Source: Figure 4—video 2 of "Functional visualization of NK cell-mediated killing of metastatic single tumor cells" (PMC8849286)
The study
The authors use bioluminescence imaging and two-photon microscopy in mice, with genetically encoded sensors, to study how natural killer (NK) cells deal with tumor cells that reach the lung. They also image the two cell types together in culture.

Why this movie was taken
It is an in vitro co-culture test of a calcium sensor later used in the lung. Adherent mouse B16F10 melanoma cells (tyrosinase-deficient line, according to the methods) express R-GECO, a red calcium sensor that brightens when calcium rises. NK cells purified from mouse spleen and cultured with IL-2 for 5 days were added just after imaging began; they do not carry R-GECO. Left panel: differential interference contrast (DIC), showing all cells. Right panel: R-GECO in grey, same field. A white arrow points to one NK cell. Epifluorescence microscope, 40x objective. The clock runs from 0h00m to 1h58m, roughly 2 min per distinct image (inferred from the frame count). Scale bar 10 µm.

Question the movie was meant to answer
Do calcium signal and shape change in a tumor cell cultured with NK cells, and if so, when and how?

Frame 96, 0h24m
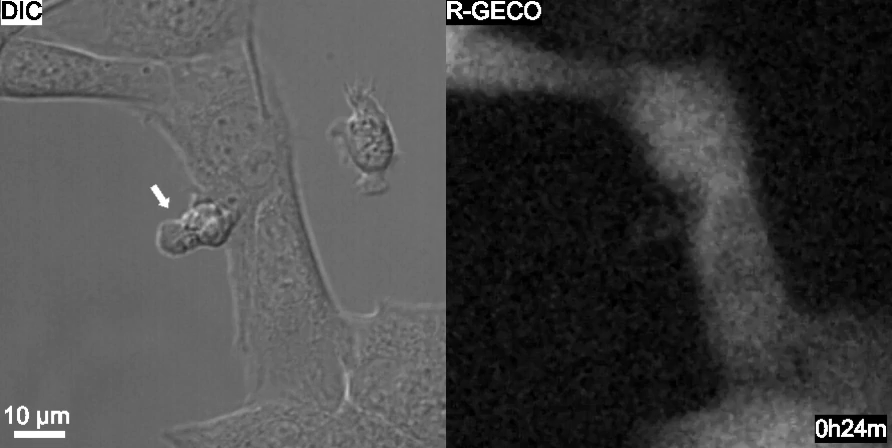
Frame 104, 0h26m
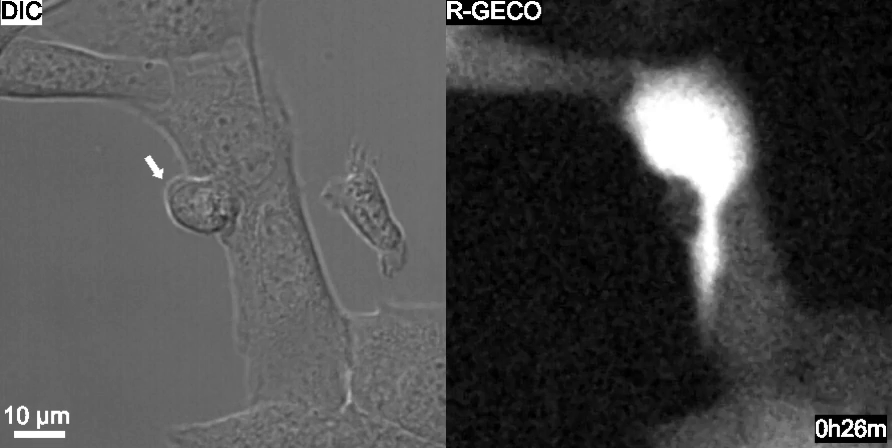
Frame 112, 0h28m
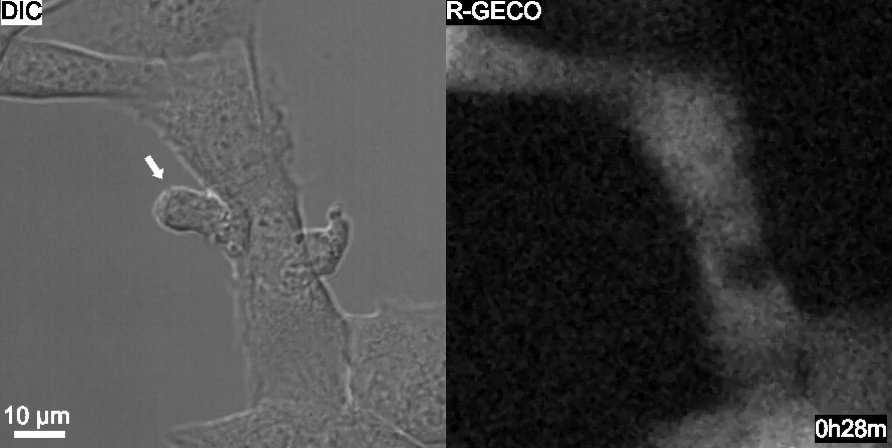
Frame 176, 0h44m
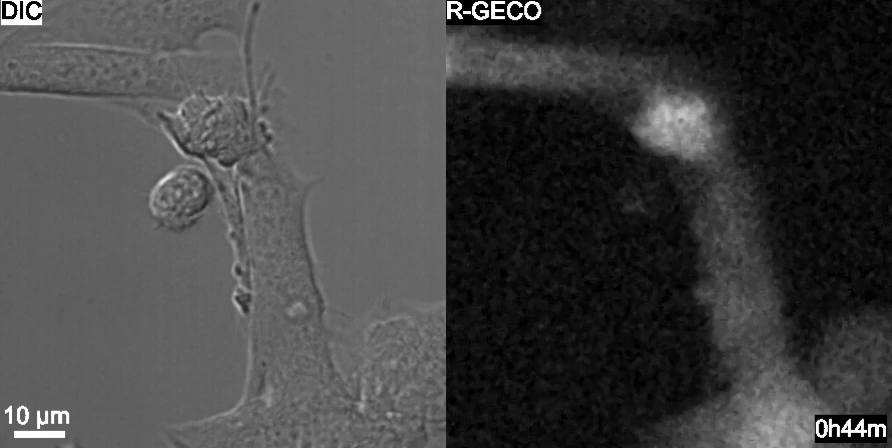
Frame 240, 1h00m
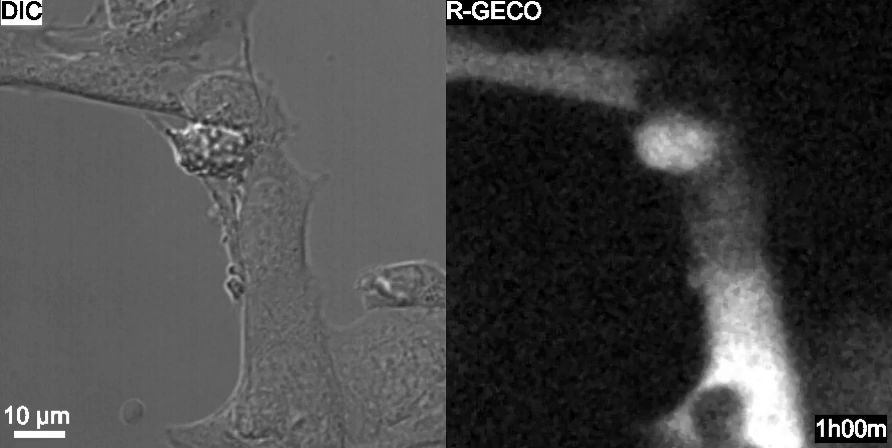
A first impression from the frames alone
Two separated calcium phases: a reversible surge after contact, then a sustained late rise that ends in sensor loss. Seen: R-GECO saturates at 0h26m, returns to about its pre-contact level by 0h28m, climbs again from about 1h10m-1h16m, stays saturated to 1h38m and is nearly gone by 1h40m. The late rise comes with little further shrinkage, so thickening alone does not explain it. Inference: the first phase is a repaired hit (perforin entry is the leading guess, unmeasured). The second is failure of pumps, ER stores or membrane in a cell already dying. The late phase could give a readout of commitment to lysis, distinct from the hit itself.

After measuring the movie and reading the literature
Tumor cell calcium spikes, then rises before bursting
In the one melanoma cell followed to its end here, a killer cell's touch is followed by a brief calcium flash, shrinking and blebbing, then half an hour of strong sensor signal until the cell bursts, a two-step curve the source paper already plots for another cell.

The tests that would settle the cause (membrane dye, caspase reporter, calcium-insensitive sensor, perforin-deficient NK cells, unclipped raw data) cannot be run on this movie. What follows is a sequence seen in full in one cell, out of three that surge.

When an NK cell touches the target, the sensor flashes for a single image at 26 min (mean 236, 91% clipped) and is back to its pre-contact value two minutes later (69.6 against 70.4). The cell then retracts, rounds and blebs. From 30 to 62 min it looks brighter, but its area shrinks and integrated signal does not rise (547k to 394k): that is rounding.

From about 64 min the footprint stays about constant (roughly 3900-4300 px), yet integrated signal climbs from 401k to 622k by 76 min, a lower bound because pixels clip. The core is fully clipped from 76 to 98 min. It then collapses (228, 33, 1) together with the DIC outline, leaving a balloon-like ring. The observation stands; the late rise begins earlier than stated.

Against the reading: an NK cell lay on the target at about 50-62 min, right before the rise, and another abutted it at 84-88 min, so a second hit cannot be excluded. The slow climb to saturation took place with no NK body seen touching the cell from 64 to 82 min. The intact neighbour drifts up by about a quarter by 76 min, later partly through glare, and other cells drop 12-13% at the moment of loss. Both effects are too small to explain the target.

The best reading is a repaired hit, apoptosis with blebbing, then calcium overload and rupture. Rupture is close to seen; perforin and pump failure are inferred.

It is not new. Figure 4 supplement 1B plots this curve for another cell, with the final loss labelled 'Cell death'. The heatmap in C shows most dying cells ending bright, though I could not count two-phase cells. The text read speaks of one surge. Figure 5 supplement 1, the same co-culture, has no calcium trace. In vivo peaks differ in time course. Other papers cover the early hit (PMC8410835; PMC7681101) and terminal fluorescence loss (PMC9043813). Only the 'commitment to lysis' reading is left, untested and unsurprising. Scored low.

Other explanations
1. A second NK hit starts the late phase (about 22%). For: NK cell on the target at 50-62 min, rise at 62-66 min, another contact at 84-88 min. Against: slow climb, and saturation is reached at 72-74 min with no NK body seen touching the target from 64 to 82 min; other surges here last one image. Not excluded.
2. Thickening only (about 4% for the late phase). For: explains 30-62 min. Against: integrated signal gains at least 55% from 64 to 76 min, clipped so a lower bound, at near-constant footprint.
3. Focus, lamp or display (under 3%). For: the neighbour patch rises by about a quarter up to 76 min and other cells fall 12-13% at 100 min; background drifts 16 to 32 counts. Against: far too small for saturation and then complete loss.
4. Calcium-independent sensor change such as pH in a dying cell (about 6%). Not testable here; may contribute.

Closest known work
Nearest: PMC8849286 (source, opened): same assay, same curve in Fig 4 supp 1B; another cell, second phase undiscussed in the passages read. Left as new: only the suggestion that the late rise is a separate marker of commitment to lysis, untested.
PMC8410835 (opened in passages): perforin-dependent GCaMP events in B16F10/OVA under CTL attack, median 30 s, 90% followed by survival. Same kind of first phase; no late phase in the passages read; fate differs from the 98% death in the source.
PMC7681101 (opened in passages): prolonged (>30 s) calcium influx about 40 min before caspase-3 activity in B16 cells; no terminal rise in the passages read.
PMC9043813 (opened in passages): sudden fluorescence loss with volume increase marks secondary necrosis under CTL attack; same terminal loss, no calcium sensor.
PMC13631255 (opened in passages): calcium entry during apoptosis delays secondary necrosis; no killer cell in the passages read.
PMC8167089 (not opened, abstract only): sustained calcium rise precedes bursting in ferroptosis.

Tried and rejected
Integrated intensity after 78 min: glare inflates the mask. Lower and upper-left cells as full repeats: no sensor loss before the end, windows mix cells. In vivo double peak as the same event: short second rise within minutes, NK cell still attached. 30-62 min brightening as calcium: integrated signal does not rise. Intact neighbour as a clean control: contaminated by the target's glare late on. Counting two-phase cells in heatmap C: resolution too low. My earlier statement that no NK cell was on the target for most of the late phase: narrowed to 64-82 min.

